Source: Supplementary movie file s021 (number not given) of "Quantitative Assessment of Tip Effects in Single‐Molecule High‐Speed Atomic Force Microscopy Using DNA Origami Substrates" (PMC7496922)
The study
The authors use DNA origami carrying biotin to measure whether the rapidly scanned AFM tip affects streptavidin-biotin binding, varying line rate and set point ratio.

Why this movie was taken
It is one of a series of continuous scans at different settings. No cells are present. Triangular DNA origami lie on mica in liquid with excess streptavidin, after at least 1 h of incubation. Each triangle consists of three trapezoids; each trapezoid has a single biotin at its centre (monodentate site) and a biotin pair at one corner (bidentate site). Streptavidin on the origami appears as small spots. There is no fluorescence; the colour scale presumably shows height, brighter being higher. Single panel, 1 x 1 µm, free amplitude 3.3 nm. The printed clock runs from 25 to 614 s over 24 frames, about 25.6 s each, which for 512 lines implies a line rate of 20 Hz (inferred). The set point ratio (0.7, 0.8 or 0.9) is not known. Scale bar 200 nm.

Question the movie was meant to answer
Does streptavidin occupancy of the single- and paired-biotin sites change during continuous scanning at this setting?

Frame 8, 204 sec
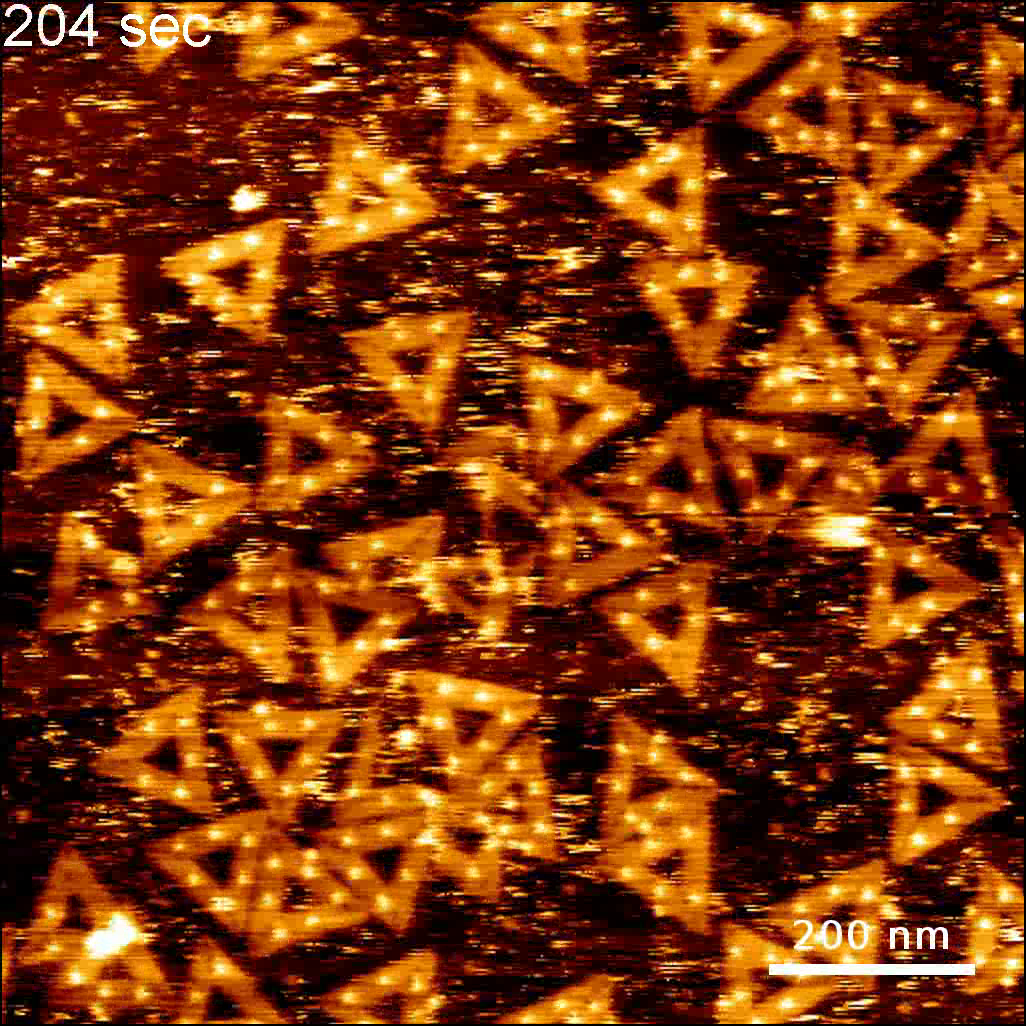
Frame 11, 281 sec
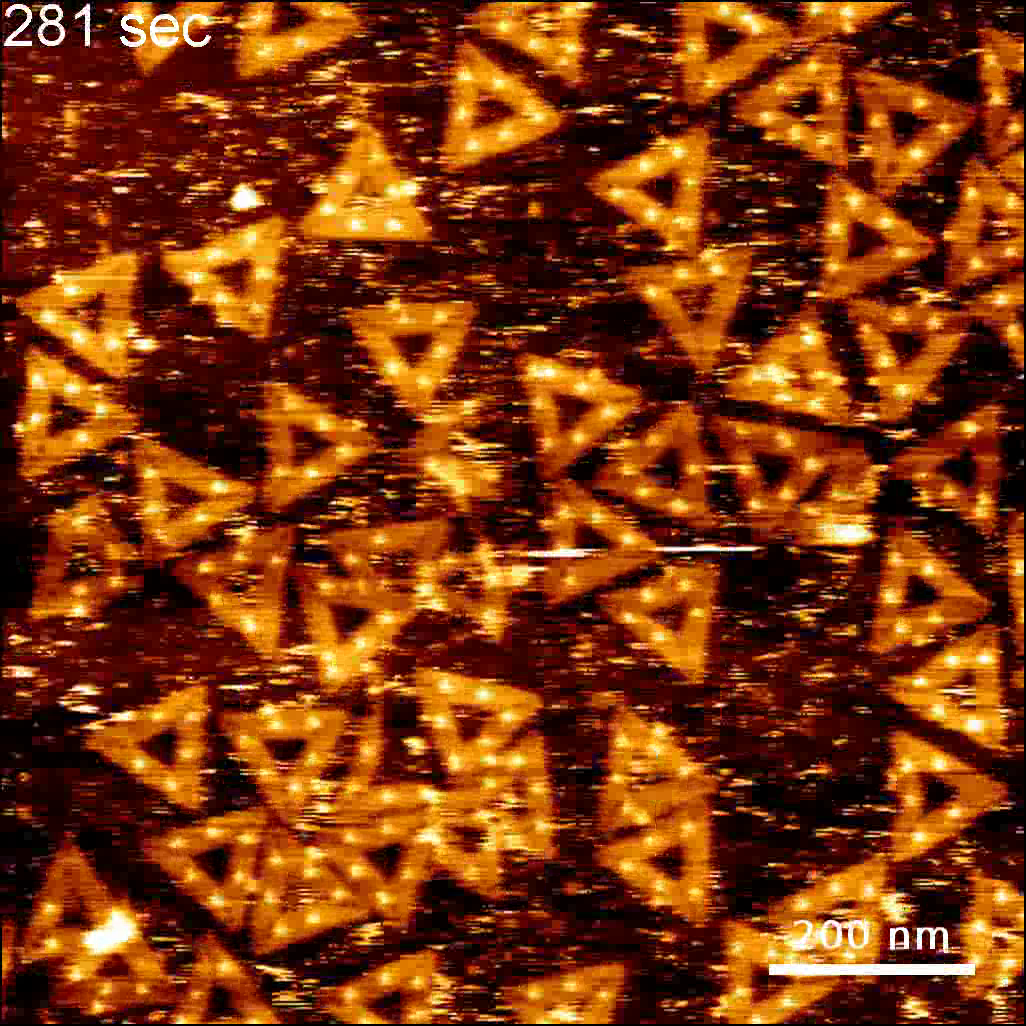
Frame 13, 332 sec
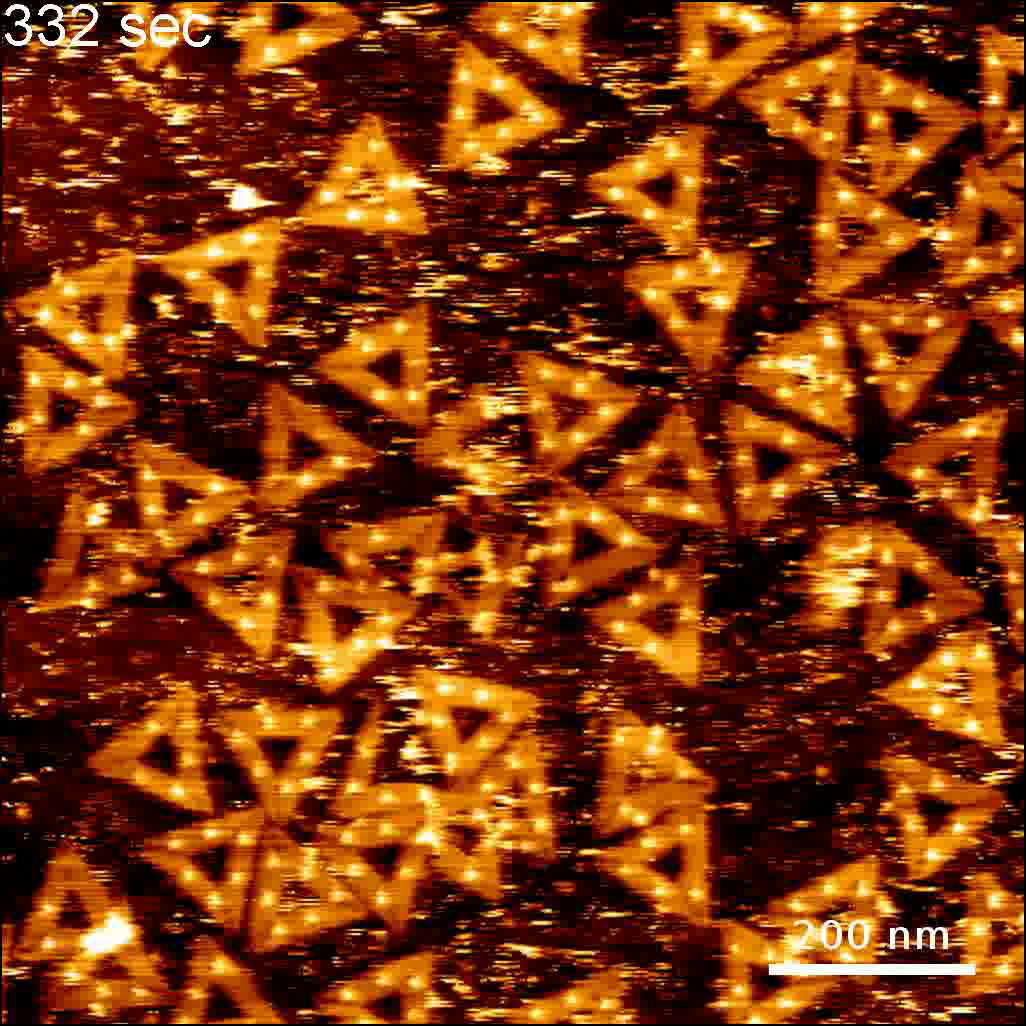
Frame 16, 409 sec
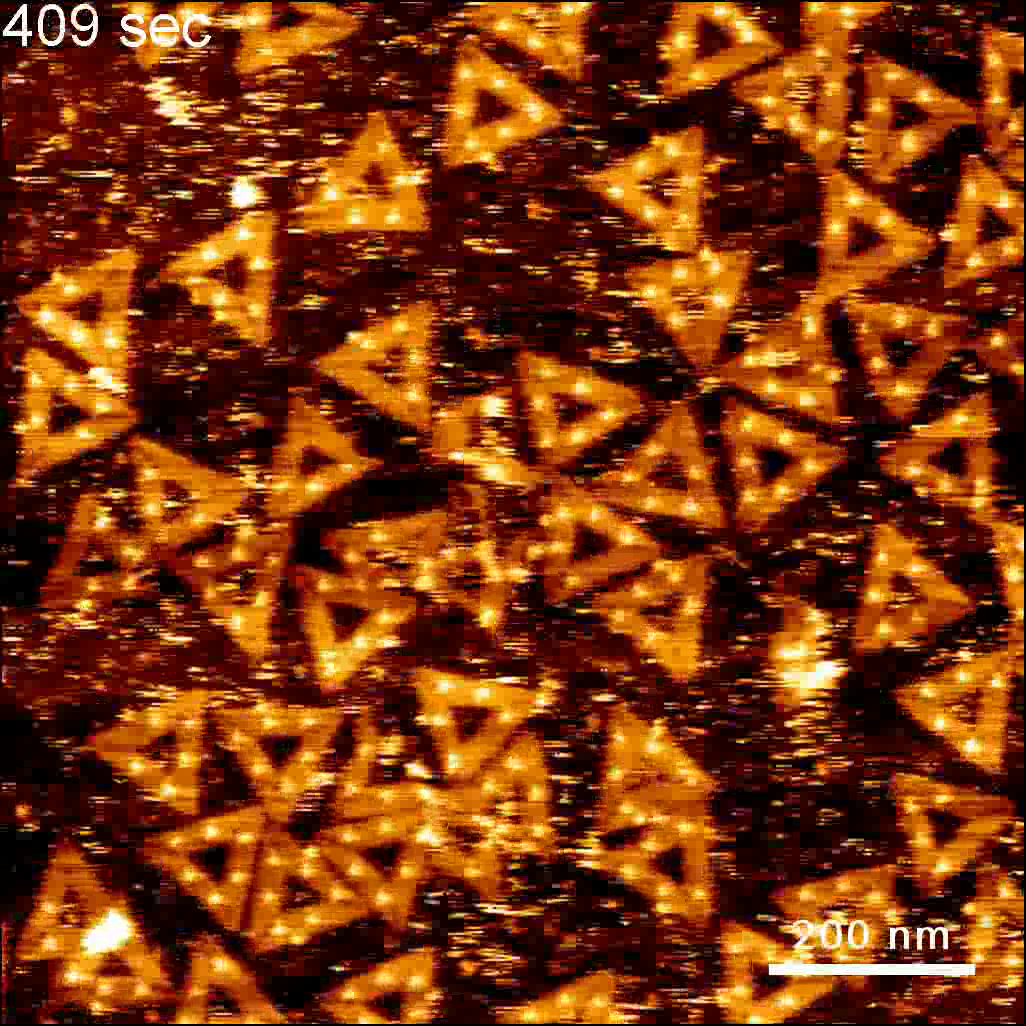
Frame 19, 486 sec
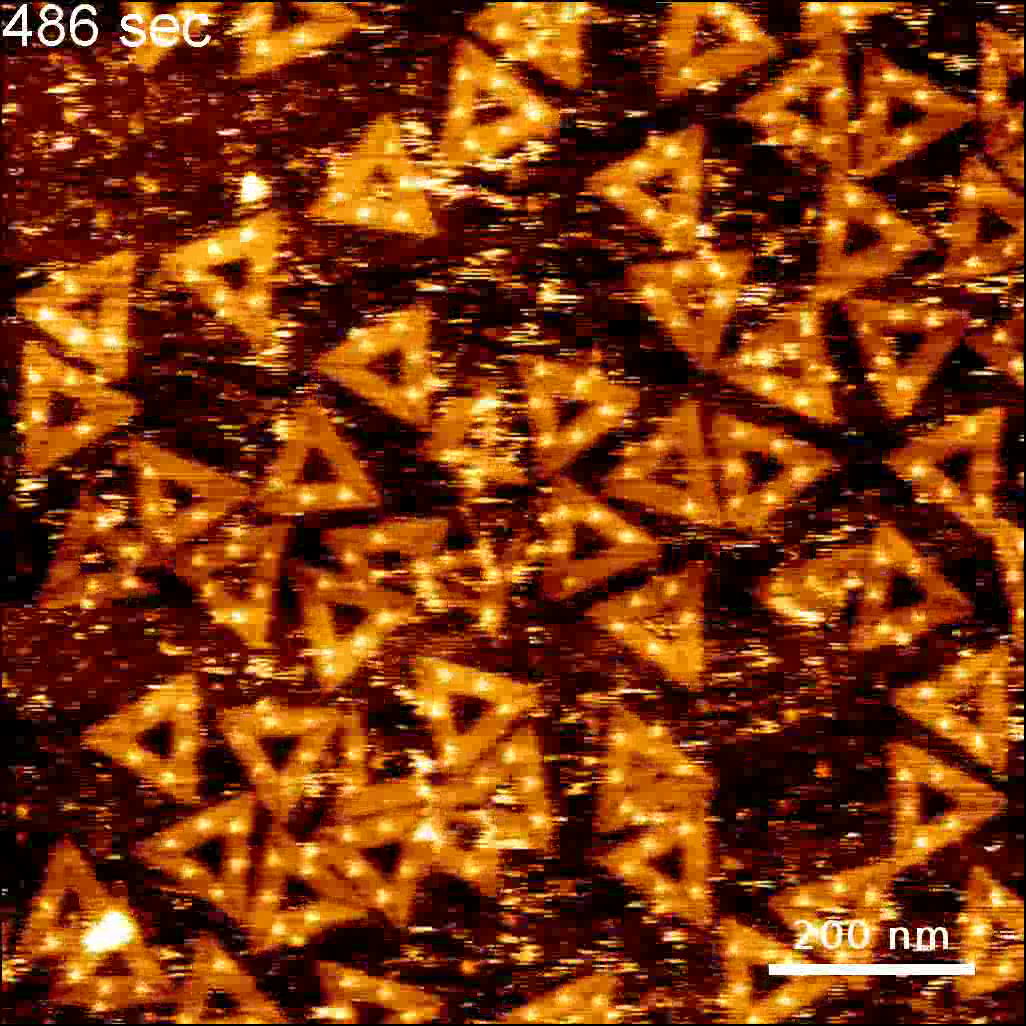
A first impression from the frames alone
Streptavidin sites empty one by one and almost never refill, although free protein is in excess. Seen: mean loading of 26 well-resolved origami falls from about 5.3 to 4.7 streptavidins. At least 16 filled sites end empty, against one clear refilling. Known: unforced streptavidin-biotin dissociation normally takes hours to days, and a vacant biotin in excess streptavidin should rebind. Inference: either the lost site is no longer competent (biotin strand pulled out or damaged) or scanning blocks rebinding. The lack of refilling is more telling than the loss itself, because a simple balance of bond rupture and rebinding would show more recovery.

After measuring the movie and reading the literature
Emptied streptavidin sites: some refill, most stay empty
Under repeated AFM scanning, DNA triangles slowly lose bound streptavidin; in this movie 10 of 43 emptied spots clearly refilled within about two minutes, while 23 were still empty at the end, largely as the source paper describes.

Streptavidin is lost from these DNA origami during scanning, but emptied sites do refill more often than the first reader thought. What cannot be tested here should come first: no area was left unscanned and the scan was never paused, so the tip as cause, and damage to the biotin, are inferences.

I scored all six sites on 27 tracked origami in every frame. Mean loading falls from 5.56 to 4.74 (mono 94 to 78%, bi 91 to 80%). The fall excludes zero when origami are resampled with one poorly imaged origami removed (-0.77, 95% CI -1.15 to -0.40). Losses are abrupt, and decoy positions rarely cross threshold. Against a simple bond-strength picture, lasting losses are similar at single- and paired-biotin sites (12 and 8).

Of 43 vacancies, 20 end in refilling as scored. Nine are one-frame blanks and one is probably a displaced spot, leaving ten multi-frame refills after two to five frames, all seen in crops. The other 23 are still empty at the end, 17 of them after 6 to 20 frames. Two groups of vacancies fit better than one refill rate (LR 23.0 and 19.6; 0 of 300 simulations as large). That result leans on dropping the doubtful spot: with it kept and one-frame gaps removed, the LR is 12.8, and resampling origami takes it as low as 4.1.

The 60 Hz movie speaks against a permanent state. Vacancies there also stay empty for long, but several refill late, including clear cases after 47 and 61 frames; some other scored late refills are fit errors. The quick-or-never split therefore does not repeat. Loss is also seen in s020 and, less securely, s013.

The paper reports the core. Fig. 1b shows a site that empties and stays empty, Fig. 1c one that unbinds and rebinds; the text says the tip removes the protein and prevents rebinding, and proposes a shielded biotin that can recover. Fig. S4 plots this condition, ending near 93% for five selected origami. I viewed every main and supplementary figure. PMC11475364, of which I read passages, adds constant-on, constant-off and fluctuating sites and a tip-linked decline despite rebinding.

What is left is a split of vacancy durations in one movie at 25.6 s per frame. Pausing the scan and re-imaging beside an unscanned area would test whether sites are blocked or damaged.

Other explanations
1. Every lost biotin strand removed or damaged: about 5%; 10 of 43 vacancies clearly refill here, and late refills occur in s006. Possible for a subset: about 30%.
2. Tip blocks all rebinding: about 5%, since refilling occurs under continuous scanning; slowing of rebinding remains possible and untested.
3. One uniform refill rate: about 20%. Disfavoured by LR 12.8-23.0, but sites on one origami are not independent, follow-up is short for late losses, and one doubtful site matters.
4. Detection loss: about 5% for the lasting losses (typical filled amplitude falls only from about 155-160 to 143-150); may explain some of the 9 one-frame blanks.
5. Spontaneous dissociation: under 5%; the paper puts k_off,tip about 4 orders above bulk k_off (Fig. S9). No unscanned area to test it.
6. Whole-origami damage: not needed; losses per origami not significantly clustered (variance 0.90 against 0.70, p=0.15), though 11, 12 and 13 lose three each.

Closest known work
Nearest: PMC7496922 (source; text read, all figures viewed): same loss, a lasting empty site, rebinding and a recoverable shielded-ligand proposal; differs in yields over time for five selected origami, with no vacancy-duration analysis.
PMC11475364 (Small 2022; passages read): 50 ms per frame HS-AFM of streptavidin on biotin DNA origami; sites constant on, constant off or fluctuating; t_on and t_off measured; occupancy falls about 40% in monodentate systems despite possible rebinding, attributed to the tip. Differs in line rate, linkers and 200 nM streptavidin; start and end intervals are excluded from t_off, so vacancies unfilled at the end are left out.
PMC12257290 (RSC Adv 2025; passages read): incomplete static yields and T4/T8 spacer effects.
Four searches showed nothing closer in the titles and abstracts returned. Left as new: only the split of vacancy durations in this one movie.

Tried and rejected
Against my reading: mixture LR drops to 12.8 (from 19.6-21.8 in subsets without 1.5) when origami 1 site 5 is kept, and to 4.1 at the low end of the origami bootstrap; s006 has late refills, so quick-or-never fails there, although a mixture still fits s006 better than one rate (LR 23.4; 12.9 without four poor fits) with a slow refill rate; mono and bi losses are similar (12, 8). Removing origami 18 and 29 with 1.5 kept: LR 13.9 and 13.1. Unconstrained six-site fits were degenerate. Origami 27, 28, 30 dropped as misfits. Clustering of losses by origami: p=0.15. s013 origami 2 mistracked; s020 origami 8 frame 4 and the low-contrast last frame treated as artefacts. other17 could not be viewed and was not used.

